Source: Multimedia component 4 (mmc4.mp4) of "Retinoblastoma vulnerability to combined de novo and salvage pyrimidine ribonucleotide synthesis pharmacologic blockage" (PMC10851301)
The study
The authors treat cultured human retinoblastoma lines with brequinar (BQ), an inhibitor of DHODH in de novo pyrimidine synthesis, and dipyridamole (DP), a blocker of nucleoside uptake, alone or together, and follow growth and death. ARPE-19, an adherent human retinal pigment epithelium line, stands in for normal cells.

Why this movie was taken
It is the vehicle (DMSO, no inhibitor) control for ARPE-19; a companion movie shows the same line with 1 µM BQ + 1 µM DP. Cells were seeded at 50,000 cells/mL (100 µL per well) in a 96-well plate the day before. IncuCyte S3, 10x, one image every 4 h for 6 days; imaging began about 40 min after compound addition. The frames are grey phase contrast, with no fluorescence colour visible; the paper's matching assay had the dead-cell dye YOYO-3 in the medium. Single panel; printed field 1.75 x 1.29 mm, scale bar 400 µm, clock 0d 0h to 6d 0h. The black strip and "clideo.com" are not data.

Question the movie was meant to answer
How do the number, shape and coverage of vehicle-treated ARPE-19 cells behave over six days, as a baseline for the drug-treated wells?

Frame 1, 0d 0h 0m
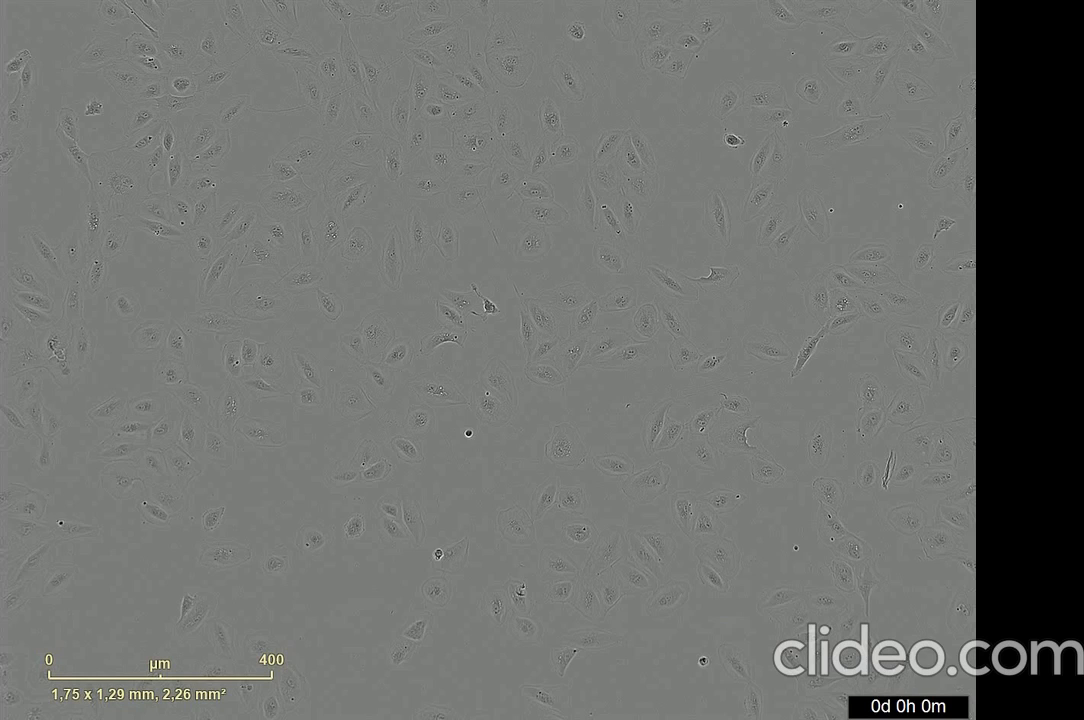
ARPE-19 is a spontaneously immortalised human retinal pigment epithelium line. In the eye this tissue is a single non-dividing sheet that supports the photoreceptors; in culture the cells crawl and divide until crowding slows them. Each division requires pyrimidine nucleotides for DNA and RNA, made de novo through DHODH on the inner mitochondrial membrane or salvaged from nucleosides imported by equilibrative transporters. Brequinar blocks the first route and dipyridamole the second. With DMSO alone both stay open, so this well should show how far the cells grow when pyrimidine supply is not restricted.

One day after seeding, the cells have attached and spread but are well short of confluence. A few hundred lie across the field, roughly what the plating density predicts. Most are oval or spindle-shaped, with a thick, granular centre around the nucleus and a thin lamella flattened onto the plastic, a sign of established adhesion. Some touch in loose clusters, but broad cell-free areas remain, leaving room to migrate and divide. A few cells have concave, retracted edges, probably from crawling. The sparse compact, refractile bodies could be dividing, unattached or dying cells, or debris; one frame cannot separate these, and dye uptake is not visible here.

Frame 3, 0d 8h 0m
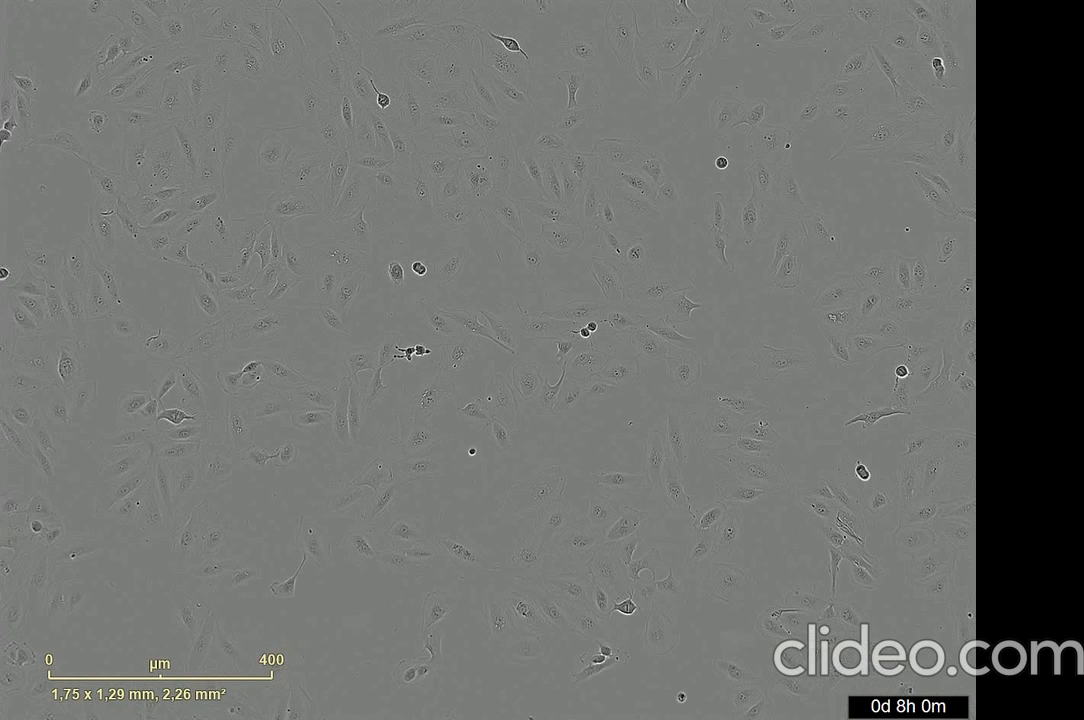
The cells have begun to enter mitosis. At 8 h about fifteen cells or pairs are rounded up and strongly refractile, far more than at 0 or 4 h. Several are paired round bodies, the form expected of daughters separating at cytokinesis, and at least three partly retracted cells have a bar across their middle, probably a metaphase plate. Rounding fits loosened adhesions and a tightening actomyosin cortex, which give the spindle room. Mitosis usually takes about an hour, so 4-hourly images catch each division once and miss many. The cluster may reflect cells recovering together from replating, but one time point cannot establish a wave.

Between divisions the cells keep crawling: neighbours rearrange, and more are elongated or have drawn-out tails and concave edges. Total number and coverage have not clearly risen.

One small dark sphere has persisted almost in place since 0 h, so it is probably a dead cell or debris rather than a mitosis. An irregular, beaded body is possibly a dying cell; occasional death is compatible with a healthy control.

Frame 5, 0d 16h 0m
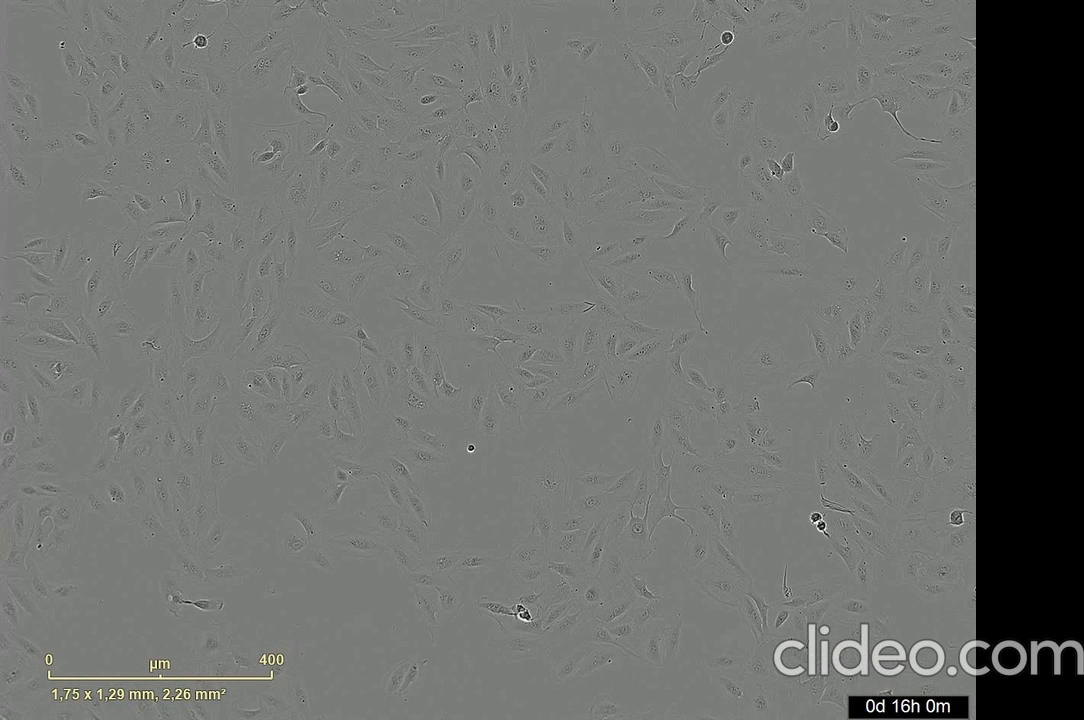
The vehicle-treated cells are still cycling, and their number is now clearly rising: roughly a third more cells lie in the field than at 8 h, as expected after many divisions in eight hours. About half a dozen rounded, refractile cells are present at 16 h, including a bright touching pair that is probably late cytokinesis. Most of the cells that were rounded at 8 h are no longer in that state, as expected if they divided and respread, although individual daughters cannot be traced at this interval. Mitoses continuing across successive images suggest ongoing, largely asynchronous division rather than one burst after replating.

The added cells show mainly as closer packing: small, narrow cells lie side by side in groups, consistent with recent daughters still adhering and flattening. Long trailing tails and shifting neighbours show that migration also redistributes them, yet wide gaps remain, so crowding is unlikely to limit growth.

The small dark sphere has barely moved, supporting dead cell or debris. The beaded body is no longer evident where it lay at 8 h, so it may have detached or drifted.

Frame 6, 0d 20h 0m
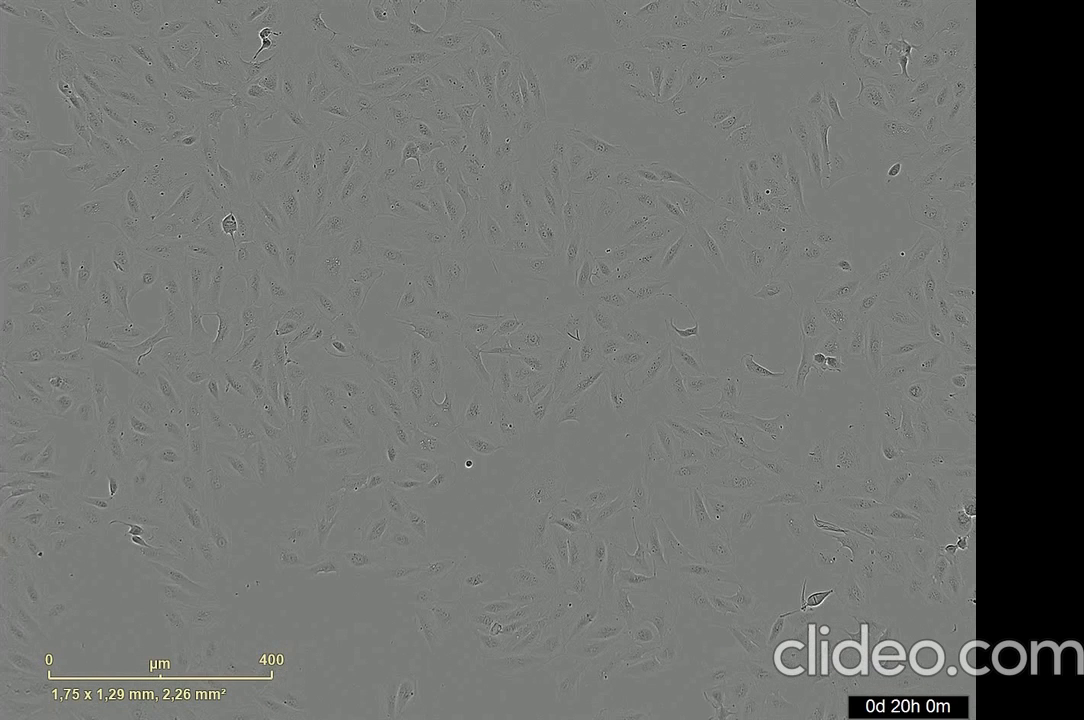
The cells keep passing through division and returning to the flattened, crawling state. The bright touching pair seen at 16 h is gone from its place, with no rounded remnant, which fits daughters that respread within four hours. Elsewhere, two small, compact cells lie side by side with thin tails pointing in opposite directions. They are probably new daughters crawling apart as they rebuild adhesions. Two tethered cells have one or two bars across their middle, so they are probably in metaphase or early anaphase, and a few other pairs remain compact.

Fewer cells are fully spherical than at 8 or 16 h, but about seven cells or pairs look mitotic or newly divided, so division is not slowing. Numbers have edged up by about a tenth since 16 h. Small spindle cells now lie roughly parallel in several groups, probably because elongated neighbours align on contact as they crawl. Large cell-free areas persist, and there is no sign of widespread death, so the vehicle-treated culture still has room to expand.

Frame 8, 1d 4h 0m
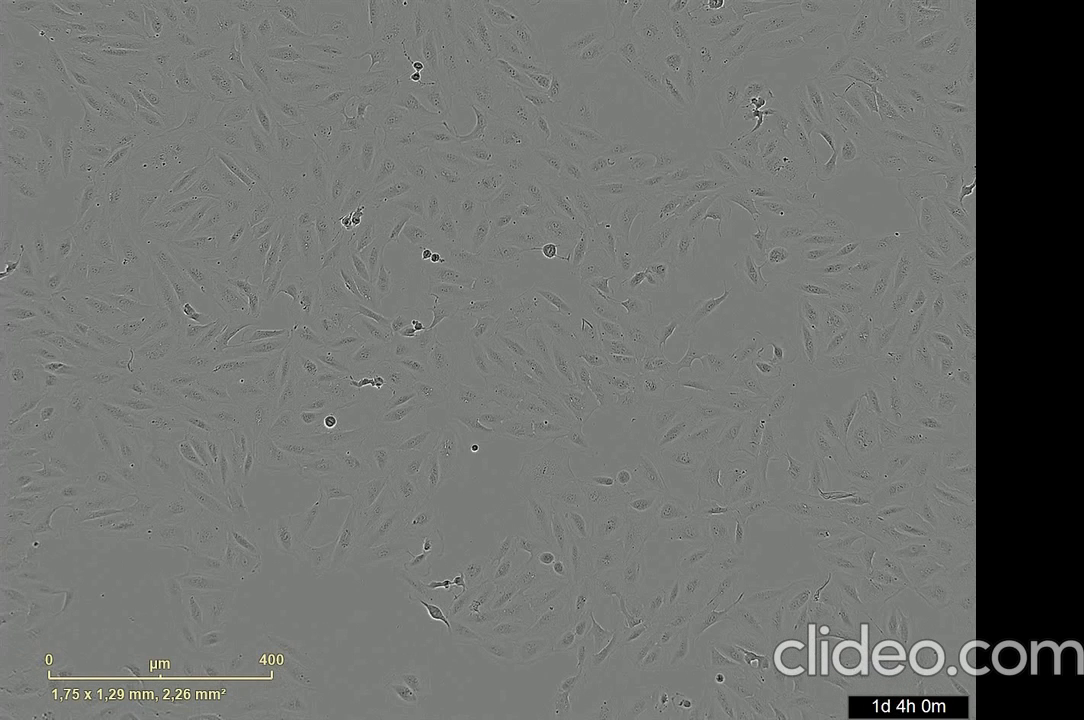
The culture has produced another cluster of divisions. Roughly a dozen cells are rounded or paired at 28 h, up from about seven at 20 h and five at 24 h. Several are touching round pairs, probably daughters in late cytokinesis, and one isolated sphere has a dark central bar that is probably a metaphase plate. Coming about 20 h after the 8 h cluster, this hints at partial synchrony, perhaps cells re-entering mitosis after one cycle. That weakens my earlier emphasis on largely asynchronous division, although two clusters sampled every 4 h could still be chance.

Cell number has nearly doubled since 0 h, and narrow cells pack more tightly into aligned groups. Such repeated entry into mitosis fits a pyrimidine supply adequate for S phase, though nucleotides are not measured here. Gaps persist, so space still permits spreading.

A few knobbly bodies could be blebbing daughters on retraction fibres or dying cells; these images cannot decide, but most cells remain flat and intact.

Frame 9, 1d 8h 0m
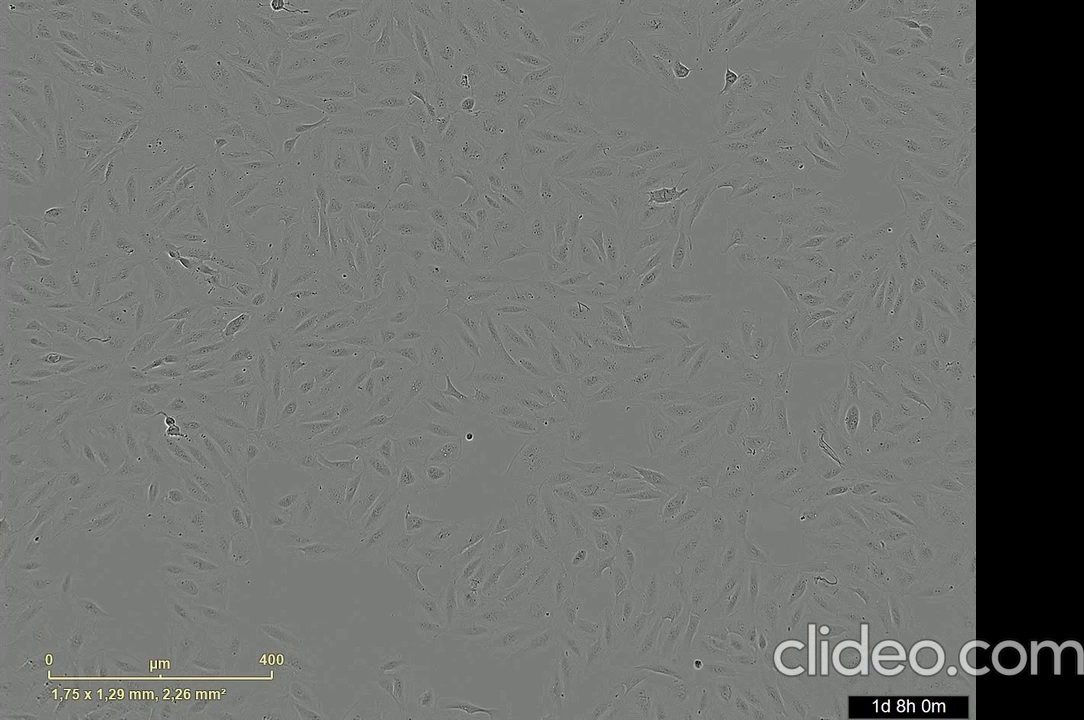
Most of the cells caught rounding at 28 h have left that state, which fits a cluster of divisions finishing as daughters flatten back onto the plastic. The sphere with the probable metaphase plate and the bright touching pairs are no longer rounded, and flat, intact cells occupy the surrounding area. Respreading probably involves relaxation of the mitotic cortex and rebuilding of focal adhesions, well within four hours.

Most of the knobbly bodies have also gone without leaving obvious fragments. This favours blebbing daughters over dying cells, although a dead cell could have floated off. The small dark sphere, by contrast, stays put.

New compact or paired cells have taken their place, about half a dozen, including a tethered, beaded pair that could be late cytokinesis or death. This drop after the 28 h cluster is compatible with partial synchrony but does not prove it, because division has not paused. Cell number has at most edged up, and crawling cells continue to rearrange around gaps that remain open.

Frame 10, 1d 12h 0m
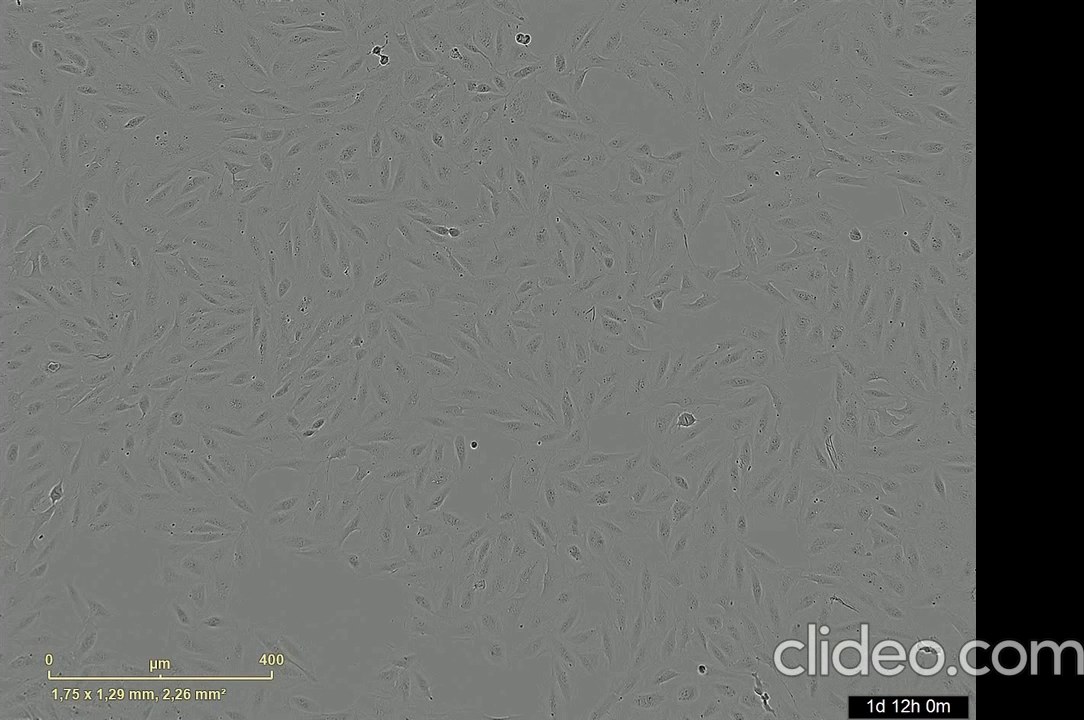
Division carries on in the vehicle-treated cells after the 28 h cluster. At 36 h one cell has retracted into a spiky, near-round body, tethered by short fibres, with one or two dark bars across its middle. It is probably in metaphase or early anaphase, with retraction fibres keeping it anchored while the spindle works. Roughly five close pairs of compact cells elsewhere are probably late-cytokinesis or newly separated daughters. The number of dividing cells is about the same as at 32 h, so the 28 h cluster is followed by a steady level rather than a trough. That weakens the case for partial synchrony; cycle times probably vary widely between cells.

The tethered, beaded pair seen at 32 h is gone and flat cells fill its place, which favours division over death, though detachment remains possible. Two other irregular, beaded bodies are still ambiguous.

Cell number has probably edged up again. Crawling cells now press into the edges of some central gaps, but the large lower-left clearing remains open, so the culture is subconfluent, with little sign of crowding limiting growth.

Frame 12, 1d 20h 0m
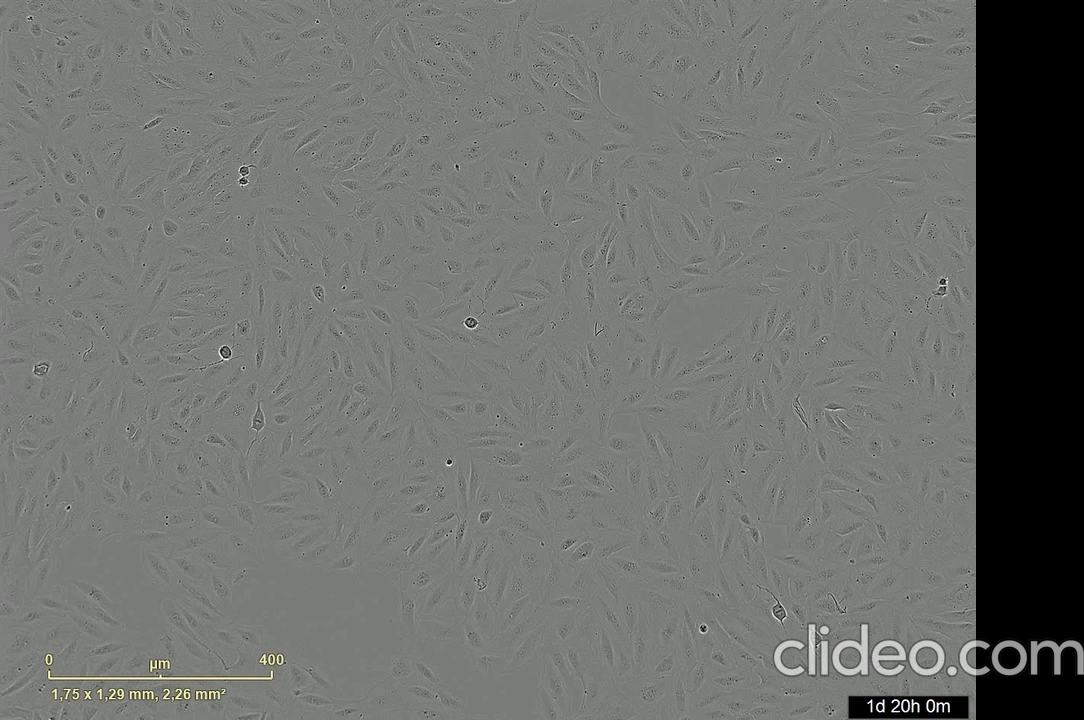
The vehicle-treated cells are closing the smaller gaps by a mix of migration and division. Between 36 and 44 h, flat spindle cells have moved into the bare patch around the small dark sphere and narrowed the other central gaps. The large lower-left clearing remains, with a few cells crawling in from its edges, so the culture is closer to confluence but not there yet.

About half a dozen cells are rounded or paired. One sphere has a central bar, and two tethered cells, one with long retraction fibres, show similar banding, so all three are probably near metaphase. The spiky mitotic cell seen at 36 h is gone and flat cells occupy its area, consistent with completed division. With no clear surge or lull, mitosis looks largely asynchronous, and crowding has not visibly stopped it.

The dark sphere has now shifted by a few tens of micrometres without spreading. Crawling neighbours probably displaced it, consistent with a dead cell or debris.

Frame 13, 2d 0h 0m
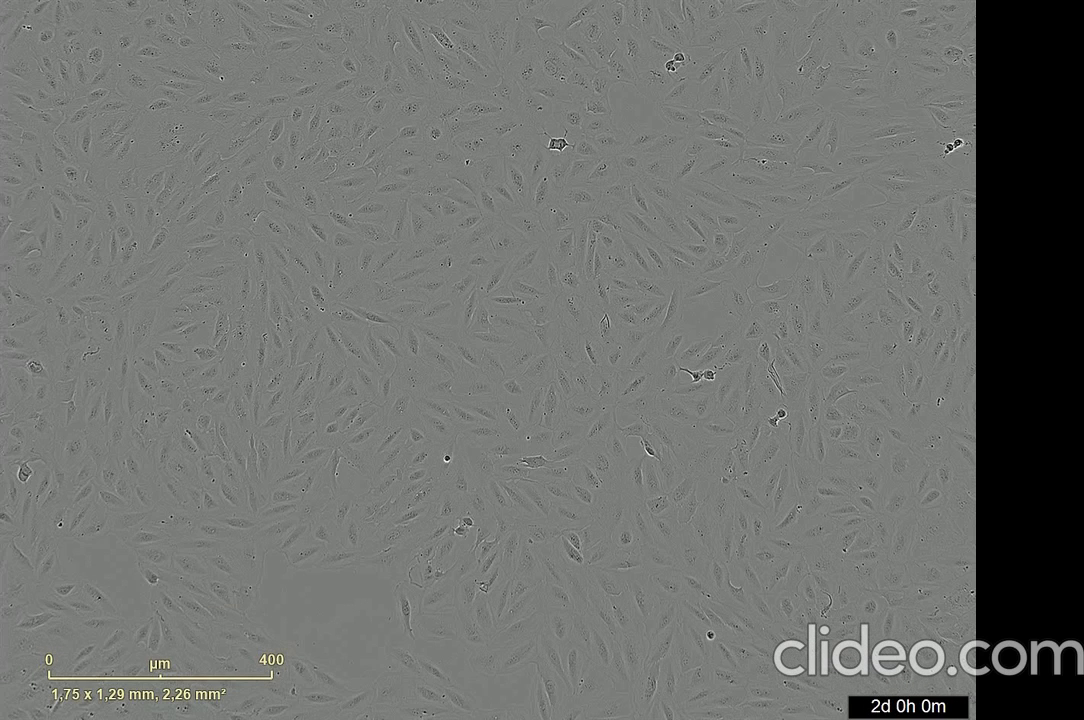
The vehicle-treated cells that were near metaphase at 44 h have probably completed division. The sphere with the central bar and both tethered, banded cells are gone, and flat, intact cells occupy their places without obvious fragments. New cells have replaced them in mitosis: one has retracted into an angular body with a dark central bar, probably a metaphase plate, and about five compact pairs are probably late-cytokinesis or recent daughters, although some beaded ones could be dying. With numbers similar to 44 h, division continues at two days without visible slowing.

Flat cells around the lower-left clearing have advanced only slightly, and its main bare patch is still open. Smooth, concave margins span neighbouring cells there, perhaps lamellae under actomyosin tension.

One crumpled, refractile body near the left edge has stayed compact and almost in place since at least 36 h. Twelve hours is long for an ordinary mitosis, so it may be a delayed or dying cell, or debris. A second compact cell lies below it, where cells were flat at 44 h, and is more likely a normal mitosis. The dark sphere remains nearly stationary.

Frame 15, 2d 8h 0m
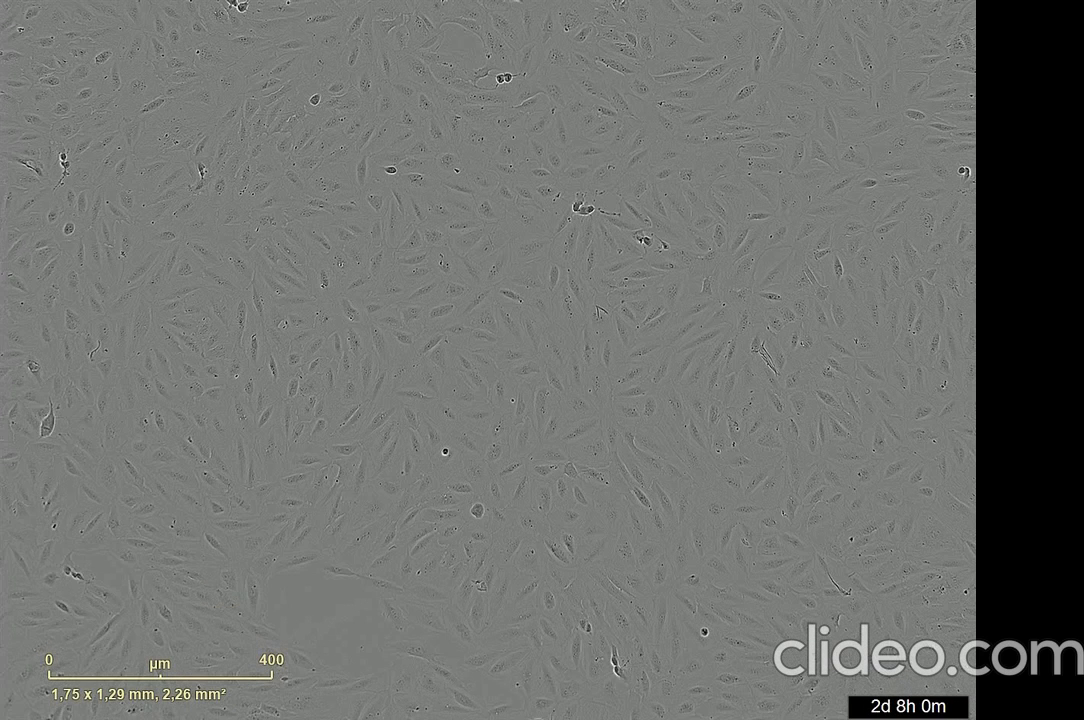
The vehicle-treated cells keep dividing while the sheet fills in. The angular cell with the probable metaphase plate at 48 h and the compact pairs around it had given way to flat cells within four hours, as expected if they divided and respread. After a brief dip at 52 h, about ten new rounded or paired cells are present at 56 h, including a touching pair near the top edge that is probably late cytokinesis. A lobed body with a beaded tail and its fragmented neighbour could be blebbing daughters or dying cells.

Flat cells now cover the gap right of centre, and an elongated cell stretches along the upper edge of the lower-left clearing, which has narrowed but stays open. Closure therefore remains gradual, probably by crawling and local division together.

The crumpled body near the left edge is still there, compact and almost unmoved about 20 h after it was first clear, so an ordinary mitosis is now unlikely; it is probably a dying or arrested cell, or debris. The compact cell below it at 48 h, by contrast, had given way to flat cells by 52 h, as a normal division would. The dark sphere is still unchanged.

